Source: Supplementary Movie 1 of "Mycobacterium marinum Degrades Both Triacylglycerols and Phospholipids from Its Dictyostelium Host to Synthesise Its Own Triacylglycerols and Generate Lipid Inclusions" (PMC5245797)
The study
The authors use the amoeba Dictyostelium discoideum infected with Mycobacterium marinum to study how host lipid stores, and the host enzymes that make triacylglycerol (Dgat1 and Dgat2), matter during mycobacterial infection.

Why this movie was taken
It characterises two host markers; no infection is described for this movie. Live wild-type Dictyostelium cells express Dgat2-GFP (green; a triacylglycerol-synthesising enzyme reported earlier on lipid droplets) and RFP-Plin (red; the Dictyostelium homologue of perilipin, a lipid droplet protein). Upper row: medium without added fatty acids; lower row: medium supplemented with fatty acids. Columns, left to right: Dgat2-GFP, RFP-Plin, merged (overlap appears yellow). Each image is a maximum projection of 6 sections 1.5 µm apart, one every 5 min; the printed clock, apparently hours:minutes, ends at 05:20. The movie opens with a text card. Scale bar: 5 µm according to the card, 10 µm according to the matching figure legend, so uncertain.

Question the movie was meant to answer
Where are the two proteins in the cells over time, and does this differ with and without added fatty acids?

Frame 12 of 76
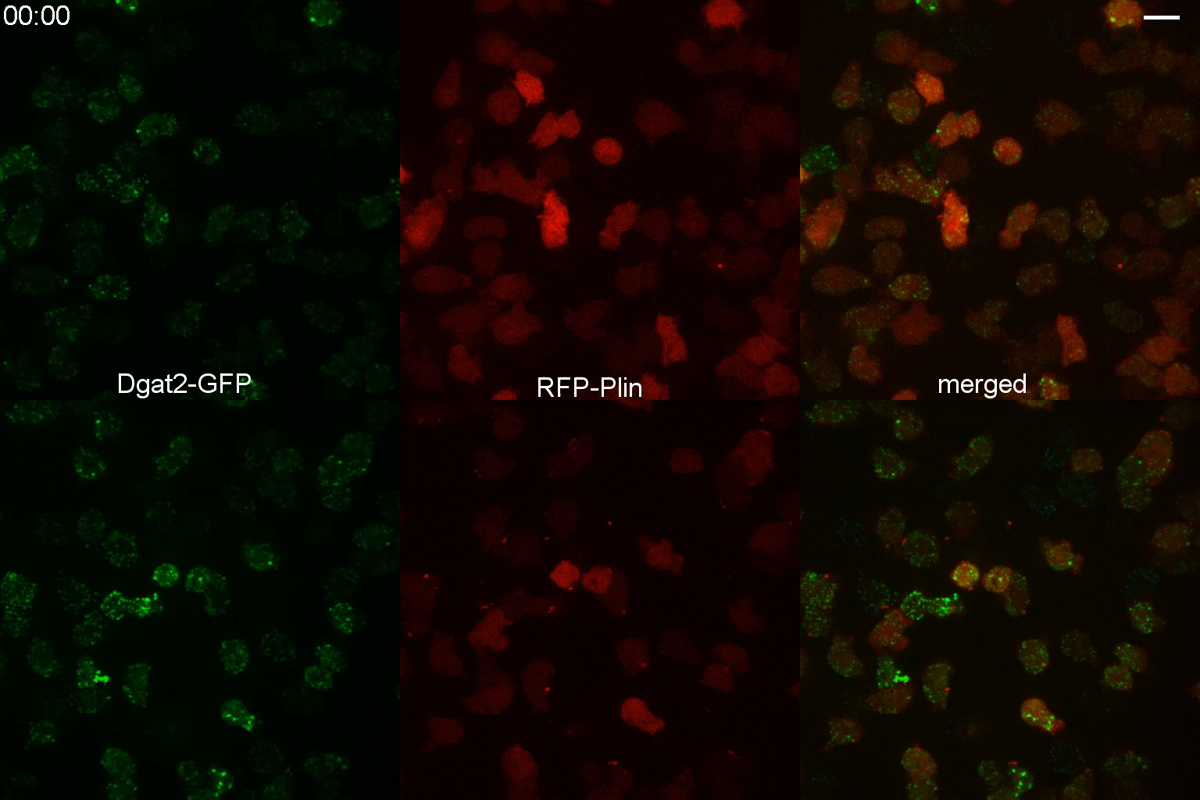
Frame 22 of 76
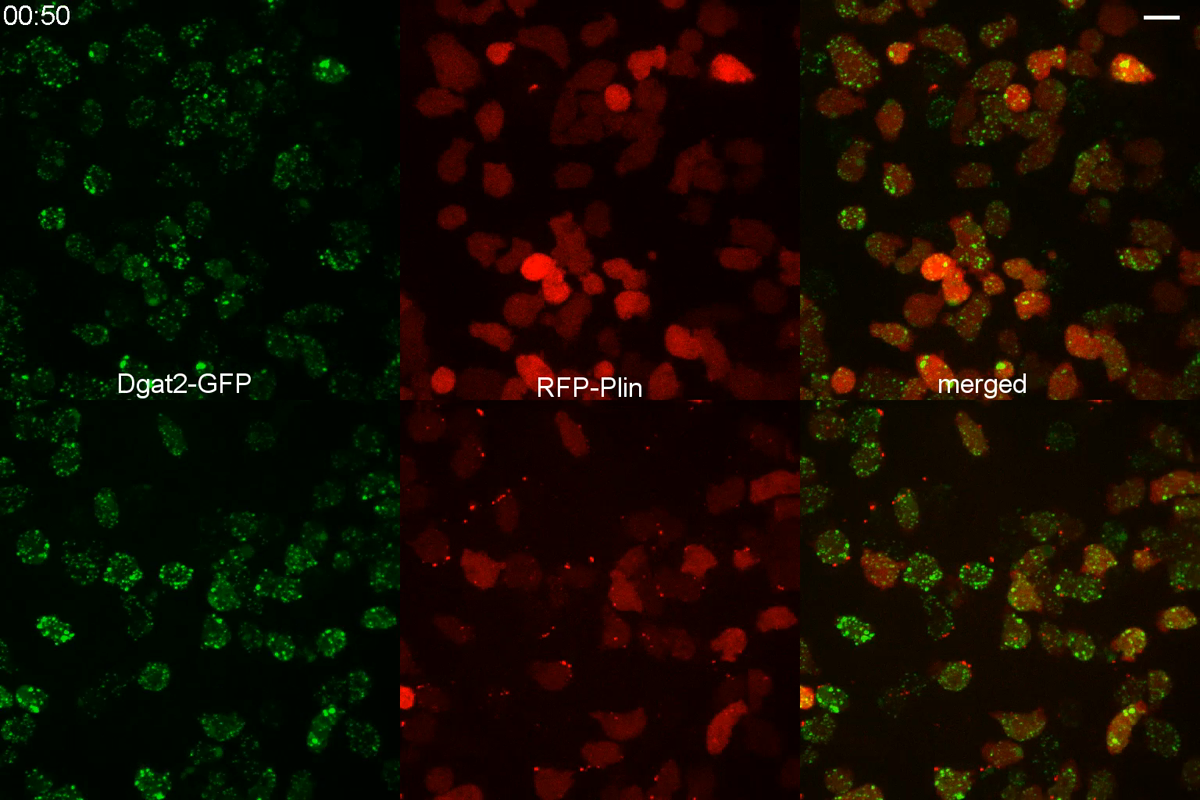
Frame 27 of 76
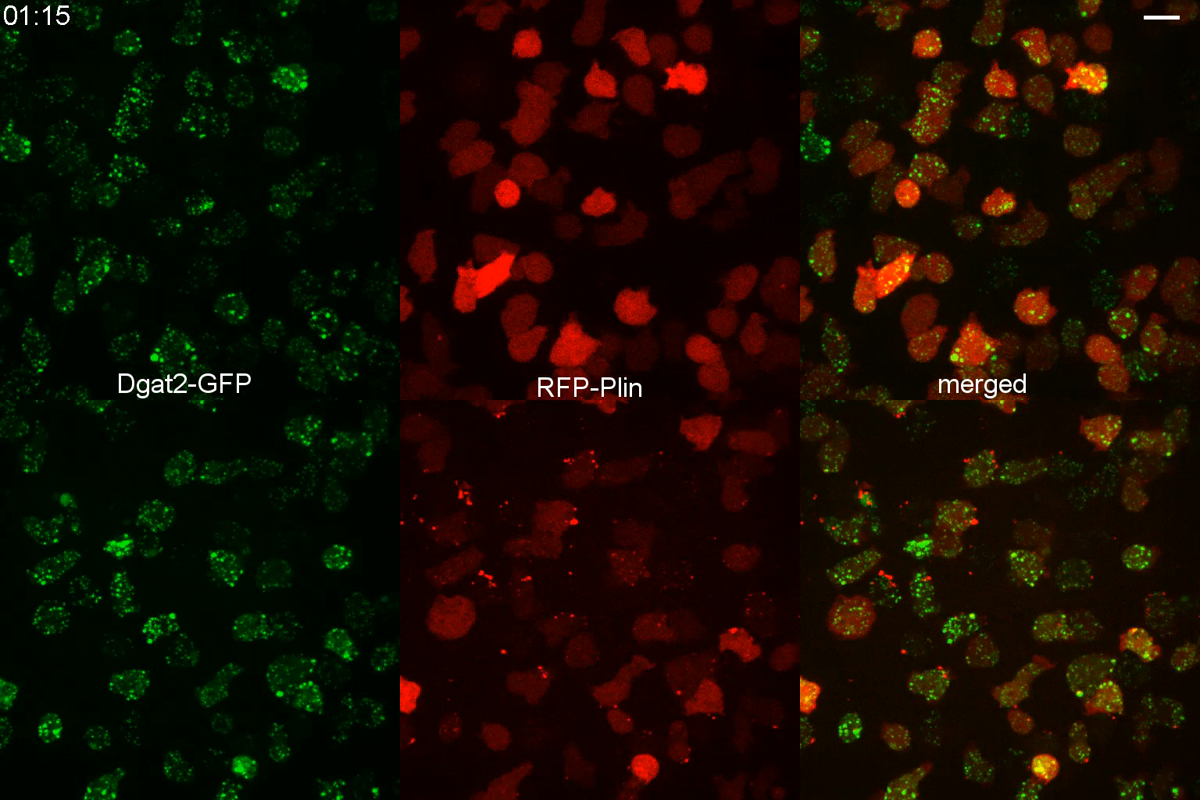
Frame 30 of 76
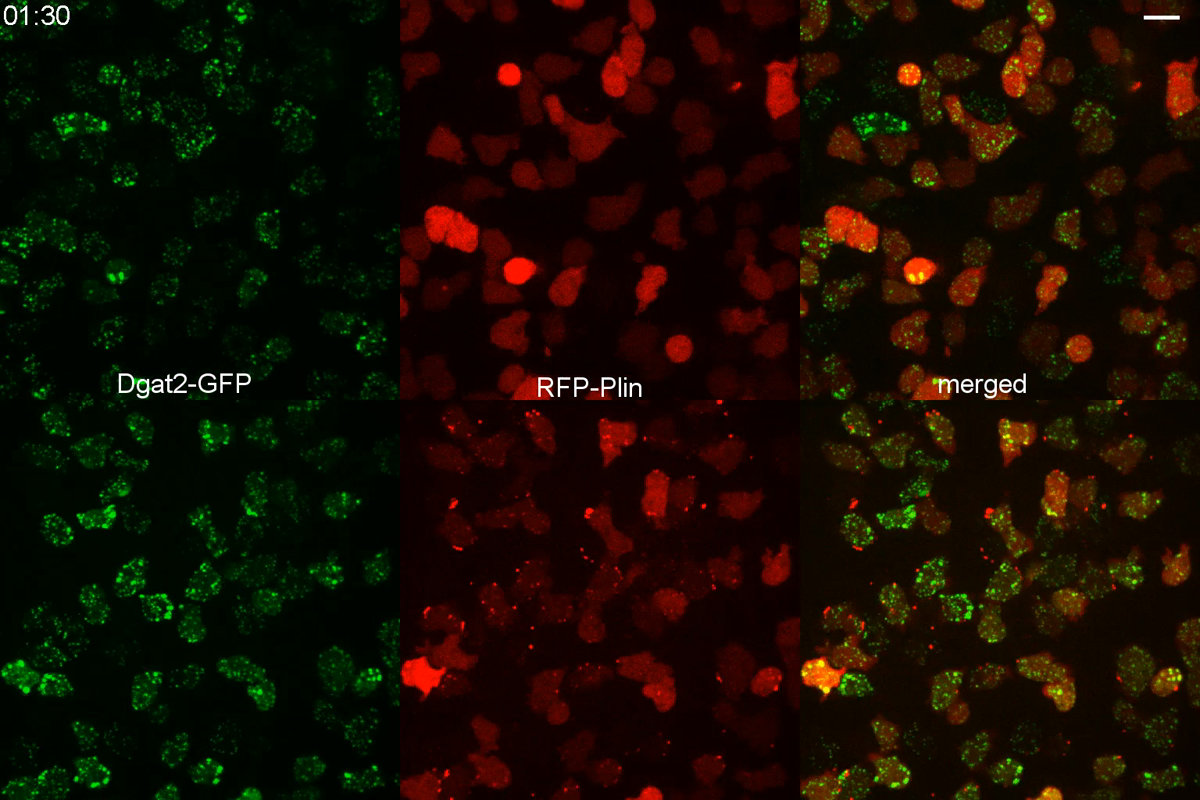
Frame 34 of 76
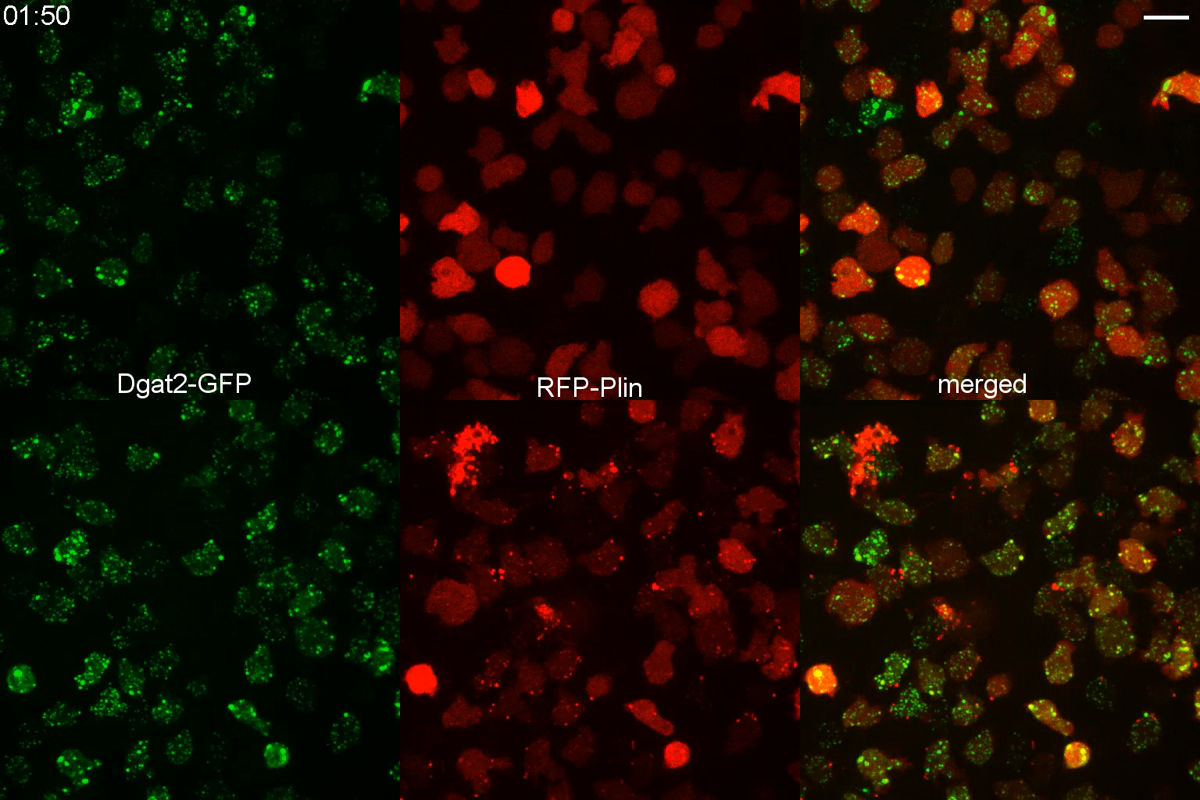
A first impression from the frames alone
Dgat2 sites exist first, and Plin joins them gradually over hours. Seen in frames: Dgat2-GFP is already punctate at 00:00, when most Plin is smooth. Fed cells become Plin-speckled from about 01:15-01:30, and the spots progressively become shared, while unfed cells keep Plin mostly smooth around similar Dgat2 spots. My earlier notes found Plin at these sites rising strongly without a matching rise in Dgat2 spot number. Established elsewhere: ER-anchored Dgat2 can reach droplets, and perilipins bind their surface from the cytosol. Inference: Dgat2 clusters may be pre-existing assembly sites or tiny droplets that attract Plin only once enough neutral lipid is present, so the coat would report filling rather than site formation. The gradual rise in sharing also suggests that sites, or cells, mature at different times.

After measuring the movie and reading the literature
Fed amoebae gradually coat Dgat2 spots with perilipin
In one filmed field of fed amoebae, spots of a fat-making enzyme were present first and the coat protein perilipin gathered at most of them over five hours, which the source paper already reports as perilipin moving onto lipid droplets; whether the same individual spots gain the coat could not be tested.

Two limits come first. The movie cannot show that individual spots change, because spot positions match between 5-min frames barely above chance. It also has one field per condition, no lipid dye, and no stated time of fatty acid addition.

Within those limits the observation holds. Amoebae carry a green fat-making enzyme, Dgat2, and a red droplet coat protein, Plin. In the fed field, Dgat2 spots with Plin enriched above the cytosol rose from about 180 of 2,568 to about 2,590 of 3,189; in the unfed field from about 110 of 1,933 to about 256 of 1,800. Coincidence of spots agrees: fed 9.5% to 80%, with chance 5.8% to 18%; unfed 18% to 33%, with chance 11% to 14.5%. Among the brightest Dgat2 spots it rose from 0.9% to 84.5% fed, and 3.3% to 6.4% unfed.

The change is graded. About 232 of 313 fed cell observations midway held both Plin-rich and Plin-poor Dgat2 spots. Brighter spots scored earlier, which blur may partly produce.

Several measurements limit the story. Plin spots came to outnumber Dgat2 spots, and about half had no detected Dgat2; low expression may explain many, but 31% lacked it even in GFP-rich surroundings. Fed Dgat2 spots fell from 657 to 484 per frame while sharing rose, as replacement would also give. Both fields began slightly above chance, unfed sharing drifted up late, and Dgat2 spots grew brighter in both. Red-only grains outside visible cells add misleading early speckle.

The proposed explanation is partly supported. That the Dgat2 spots are droplets rests on the paper: electron microscopy without feeding, and a cited lipid stain. Pure assembly sites are less likely, since cells lacking Dgat2 still make droplets when fed and cells lacking Dgat1 do not. Filling as the trigger is untested; some large Dgat2 bodies in unfed cells stay Plin-poor. I put reuse of the same spots at even odds, with replacement the main rival.

The source paper already states the result: Plin is cytosolic although Dgat2 droplets exist, then moves to droplets soon after feeding, citing this movie, with both states in Fig 1B. A study of human adipocytes reports similar behaviour of a soluble perilipin and explains it by surface tension during fast loading. In insect cells Dgat2 reaches droplets late; plasmid overexpression may explain its early presence here, as the authors allow. What is left is a kinetic detail from one movie.

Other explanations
1. Turnover: Dgat2-only spots vanish and new droplets appear with both proteins. For: tracking fails; Dgat2 spots fall 26% from peak; Plin spots increase fourfold. Against: the Plin ratio broadens as one hump with no second population, though gradual replacement could give that too. 0.3 as the main route.
2. Plin-first droplets that acquire Dgat2 later. For: many Plin-only spots, 31% even in GFP-rich surroundings. Against: Dgat2 spots outnumber Plin spots early (409 to 178) and sharing among bright Dgat2 spots rises from 0.9% to 84.5%. 0.1.
3. Dgat2 clusters are ER assembly sites, not droplets. Against: EM and cited LD540; large Dgat2 bodies in unfed cells stay Plin-poor (examples, not counted); dgat2 knockouts form droplets on feeding, dgat1 knockouts do not, so Dgat2 sites are not required. This does not exclude such sites when Dgat2 is overexpressed. 0.07.
4. Display, crowding or bleed-through artefact: chance control, unfed control and threshold sweep speak against it. 0.03.
5. Two droplet types, possibly caused by overexpression (the authors' own suggestion): compatible with the early state; late sharing argues against lasting separation.

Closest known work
Nearest: PMC5245797 (source, opened): the same observation from the same movie. Left as new: only the measured time course and the mix within cells.
PMC11413419 (opened): human PLIN4 is cytosolic in adipocytes that already hold PLIN1 droplets, moves to peripheral droplets after oleic acid, and prefers fast over slow loading, attributed to surface tension. Same: a soluble perilipin ignores existing droplets until feeding. Differs: mammalian, fixed cells, no Dgat2, other droplets.
PMC5035145 (opened): DGAT2 and GPAT4 move late to a subset of mature droplets in insect cells; differs in order.
PMC10350540 (opened): perilipins are cytosolic without droplets and recruited on induction; no enzyme-first kinetics in Dictyostelium.
PMC10259473 and PMC5612234 (opened): Dictyostelium droplet background; the passages read give no order of the two proteins.
PMC4000106 and PMC3837934 (Du et al.): tried, not in the open collection; may hold related data.

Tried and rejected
Single-spot tracking: near chance at 5-min spacing, so no order at single spots. S4 Bodipy counting: wild type rose from 163 to 371 spots, but dgat1 cells, which visibly lack droplets, scored 271 to 353, so the count failed its own check and was dropped. Cell-by-cell synchrony as the main pattern: not supported. Plin-only spots as a separate droplet class: not adopted, because low GFP may hide Dgat2 in many cells, but not excluded, and no chance control was run by GFP level. Red grains outside cells: real in the fed field, identity untested.

